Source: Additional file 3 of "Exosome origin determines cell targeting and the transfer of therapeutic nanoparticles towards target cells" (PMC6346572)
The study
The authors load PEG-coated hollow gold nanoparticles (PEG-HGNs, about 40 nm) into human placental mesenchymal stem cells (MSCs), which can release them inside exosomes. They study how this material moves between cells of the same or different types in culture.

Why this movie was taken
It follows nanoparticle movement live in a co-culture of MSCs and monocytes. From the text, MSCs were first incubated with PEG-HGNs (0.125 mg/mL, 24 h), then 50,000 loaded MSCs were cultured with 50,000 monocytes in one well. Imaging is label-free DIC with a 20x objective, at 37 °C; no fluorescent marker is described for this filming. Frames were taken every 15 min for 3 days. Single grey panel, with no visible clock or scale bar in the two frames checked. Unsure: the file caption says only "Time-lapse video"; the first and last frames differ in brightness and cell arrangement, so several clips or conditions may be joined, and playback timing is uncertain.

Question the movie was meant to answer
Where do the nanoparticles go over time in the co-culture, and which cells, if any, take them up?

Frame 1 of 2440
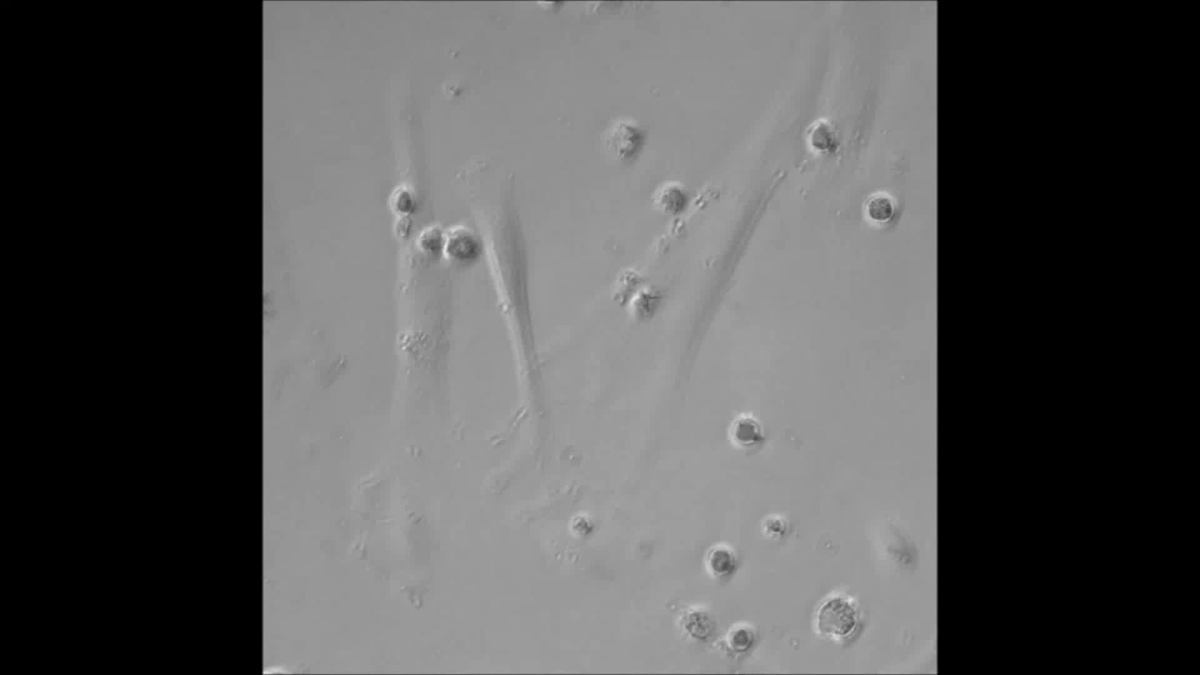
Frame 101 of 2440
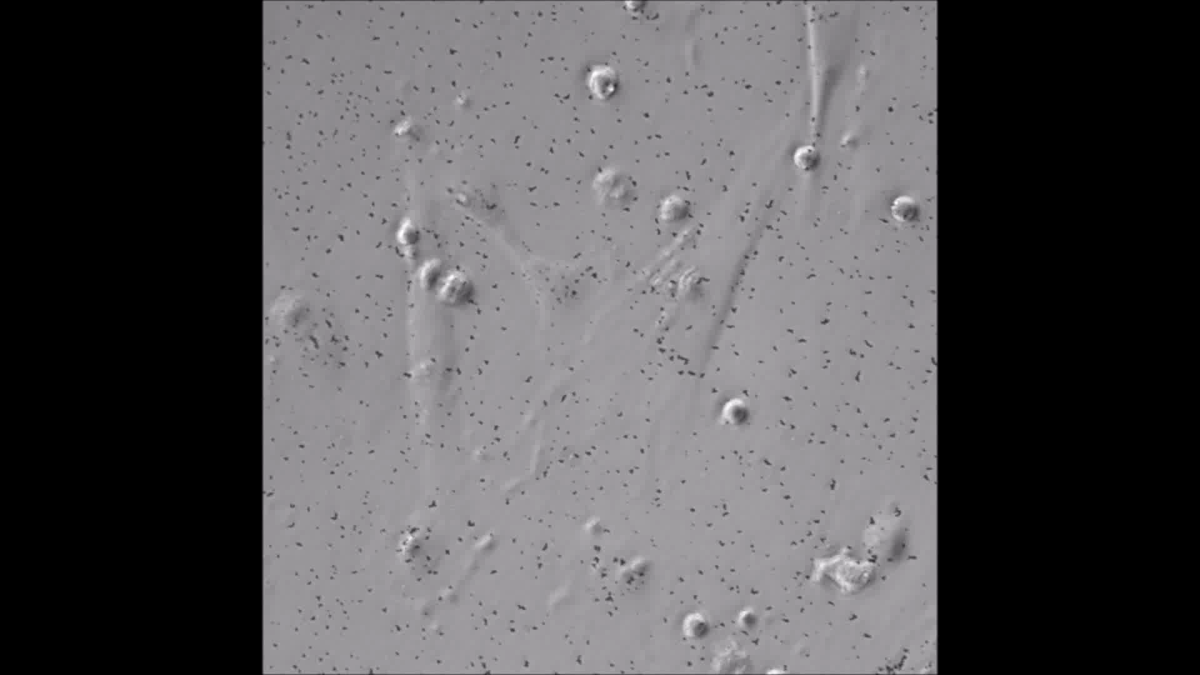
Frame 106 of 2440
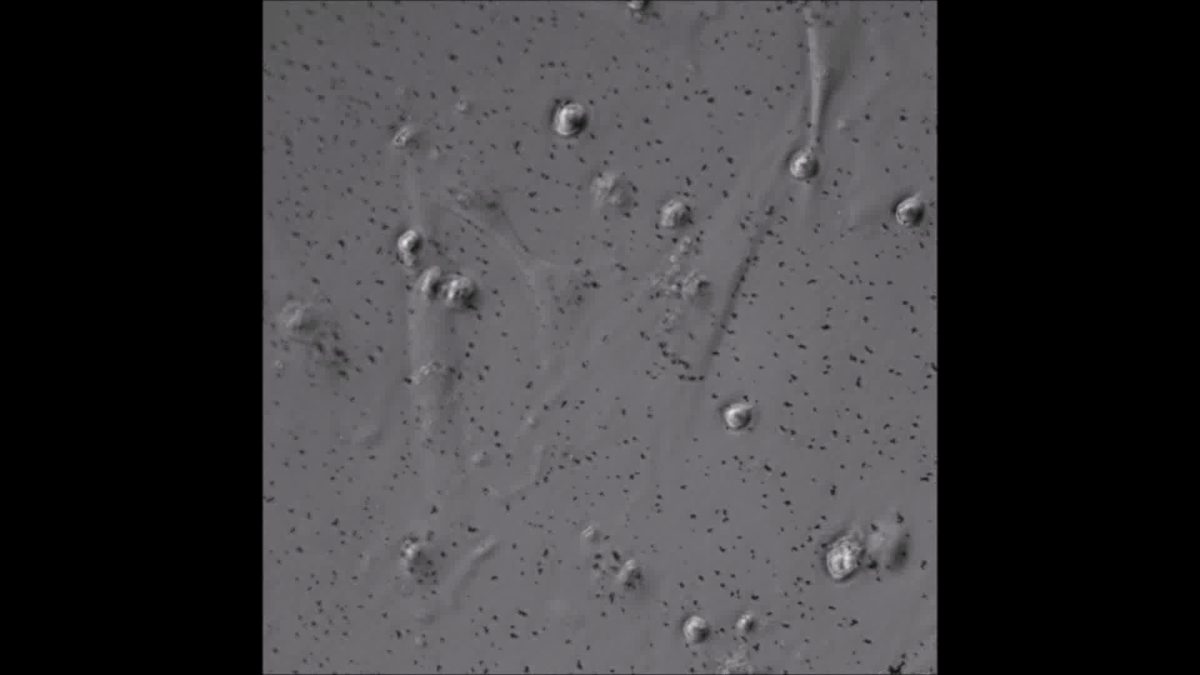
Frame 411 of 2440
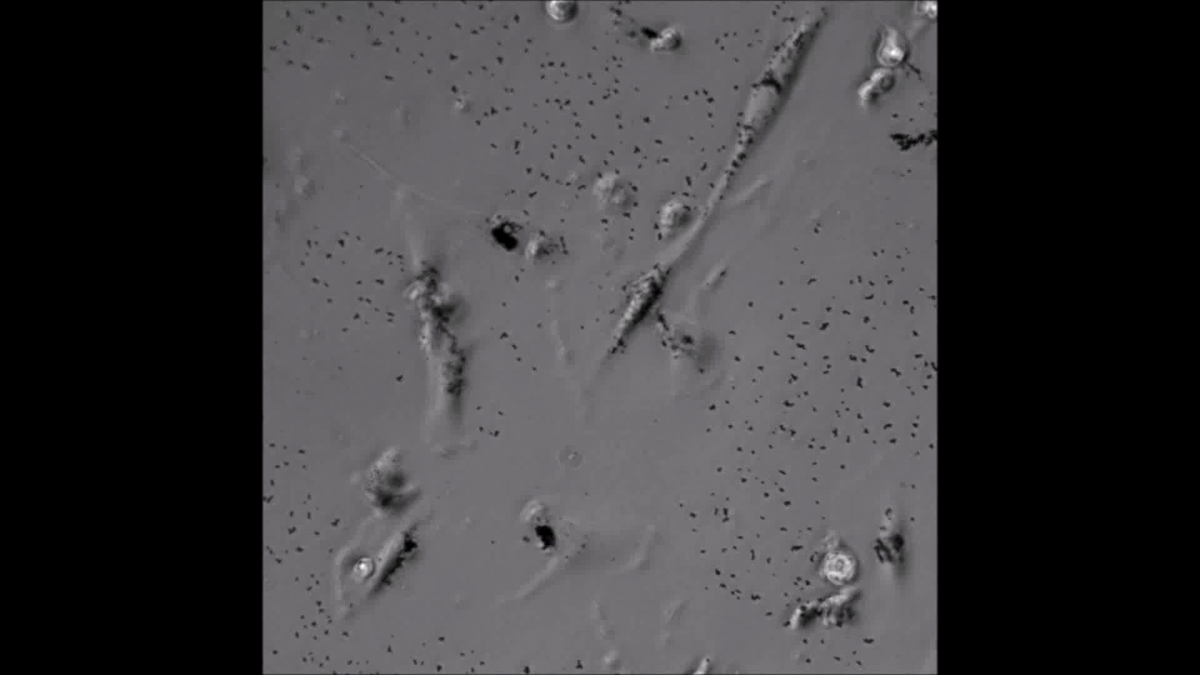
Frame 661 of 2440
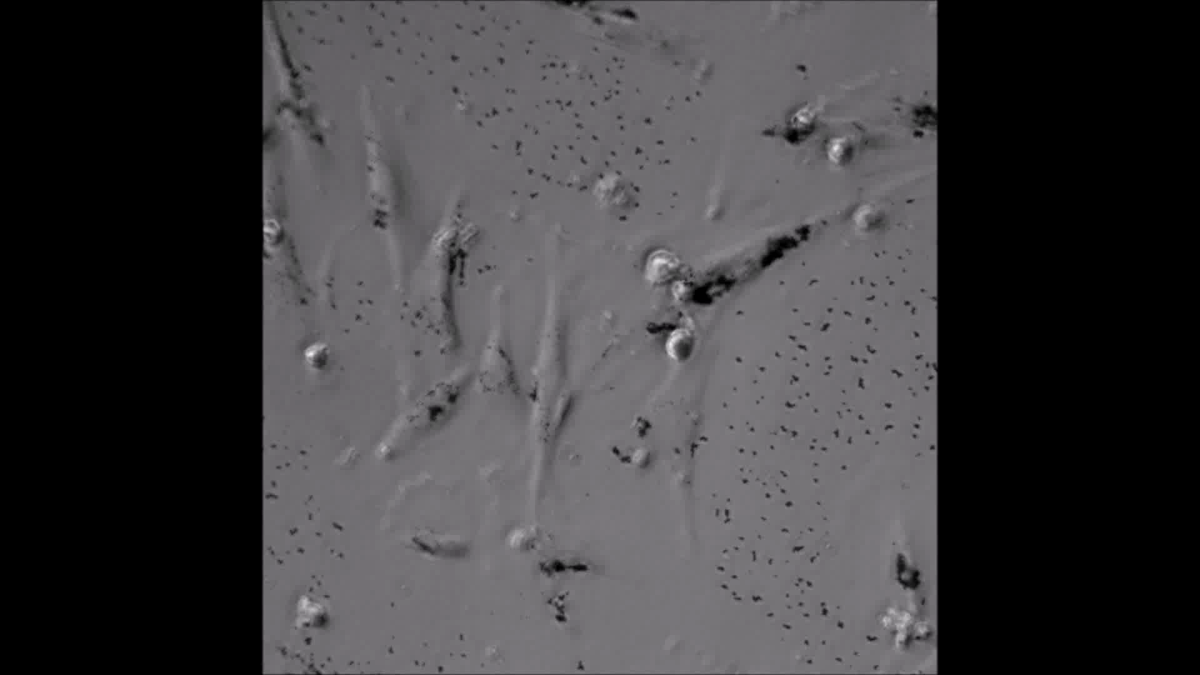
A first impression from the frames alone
An even carpet of dark aggregates appears on cell-free ground within the first hours, then coarsens. Seen: the substrate is almost clean at frame 1. It is evenly speckled by frame 70 (about 2 h if each image lasts about 8.6 movie frames) and coarser by frames 101-140. Cleared ground later does not refill, so deposition looks like one early episode. Inference: density does not fall off with distance from the MSCs, so this fits aggregates settling or nucleating from the medium better than local exosome secretion. Particles carried over with the cells, particles added around the start of filming, gold released by dying MSCs, or a non-gold precipitate are all possible. It matters because neighbours then have a free-particle source that bypasses exosomes.

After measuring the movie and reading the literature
Dark specks land evenly across the dish
In the one movie that shows it, an even layer of dark specks lands on the whole culture floor in about the first three hours and cells then sweep it up, most likely because gold particles had been added to the medium at the start; whether the specks are gold was not tested.

What cannot be tested comes first. These files hold no particle-only well, no medium-only well and no elemental test, so neither the gold identity of the specks nor the cause of their arrival is proven. All numbers come from one field of one movie.

What is seen is solid. A nearly clean floor becomes evenly peppered: cell-free density climbs from 3.9 to 24.7 specks per 10,000 pixels between frames 11 and 101, about three hours on the inferred clock, and mean speck area doubles. New pale specks keep arriving while most of those already down stay put and darken. A focus change before frame 11 and an exposure step at frame 106 distort the ends of this rise, not its middle.

The specks ignore the cells, within error. By frame 101 density is flat with distance and equal over cells and bare ground. Against random placement, 15 of 15 tests give |z| below 2. Against this reading, 14 of the 15 lean slightly towards cells, most at frames 11-31, so a small early bias or miscounted cell edges remains possible. Ground swept by cells then stays nearly bare until late in the movie, and the sweeping cells darken. This looks like material landing from the medium and being gathered, not secretion spreading from donors.

It seemed important because the MSCs were said to be pre-loaded. At frame 11, 0 of 4 clearly visible MSCs are grain-filled, against 11 of 11 outlined MSCs at the start of Additional file 2 (those were recognised by their grains). File 2 carries the green track of Fig. 4c sequence a; 0 of 488 decoded frames of movie 3 carry one. Methods describe a design with particles added simultaneously to the co-culture. Movie 3 fits that, yet the Fig. 4 caption assigns the files the other way round and the text cites both as pre-loaded. I infer swapped labels at 85%, with caption, text and the unlocated sequence b against me.

On that reading the carpet is the added dose reaching the floor. Settling of dense agglomerates, its weight in gold uptake and cells clearing particle carpets are known. The paper does not report the deposit; the supplement's images could not be opened. Left as new is a live count for this particle and a labelling conflict. Settling versus growth on the glass stays open. In this movie, and no wider, particle uptake by a cell should not be read as exosome transfer, because specks cover the floor.

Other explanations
A. Local secretion of gold-loaded vesicles by MSCs: predicts grain-filled MSCs first (0 of 4 seen) and specks dense near them (z -1 to -1.8 at frame 11, not significant, about 0 by frame 101). About 2%.
B. Free particles carried over with pre-loaded, poorly washed MSCs: also cell-independent, but predicts dark MSCs; 0 of 4. It would agree with the caption. About 8%.
C. Gold from dying loaded MSCs: needs loaded cells and a local source; neither seen. About 1%.
D. Non-gold precipitate: cannot be excluded optically. Against: swept material builds dark cell-associated clumps resembling file 2's cells (inference). About 10%, overlapping with the above.
E. Focus/exposure artefact: explains part of frames 6-11 and 101-106 only, not the rise 11-101. About 1%.

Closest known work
Nearest: PMC8911762 (opened in passages): gold nanorods agglomerate and settle in medium, and the small settled fraction weighs heavily in uptake. Same: gold agglomerates reaching cells from above. Differs: nanorods, RAW264.7, no live movie of landing or sweeping. Left as new: only a live count for this particle and co-culture (n = 1 field), and the file-label conflict.
PMC3012653 (opened in passages): sedimentation/diffusion model; dense particles above about 200 nm reach the floor by sedimentation. Same mechanism, no movie.
PMC2195451 (opened in passages): phagokinetic tracks, cells clear a bead carpet while migrating. Same clearing; beads laid on purpose.
PMC5485545 (opened in passages): agglomeration changes silica uptake route. Related only.
PMC6346572 (source): deposit not reported.

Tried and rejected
First counting script returned nothing, replaced by a check. Looked for and not found: density gradient from cells (random-placement test a check, |z| < 2 in 15 of 15 though 14 negative), substantial refilling of cleared ground, green track in movie 3 (0 of 488 frames), even carpet in file 2, exposure step as the whole cause of coarsening. Fig. 4c sequence b not located. Supplement images could not be opened. No micrometre sizes: movie 3 has no scale. Searches found no report of this deposit.

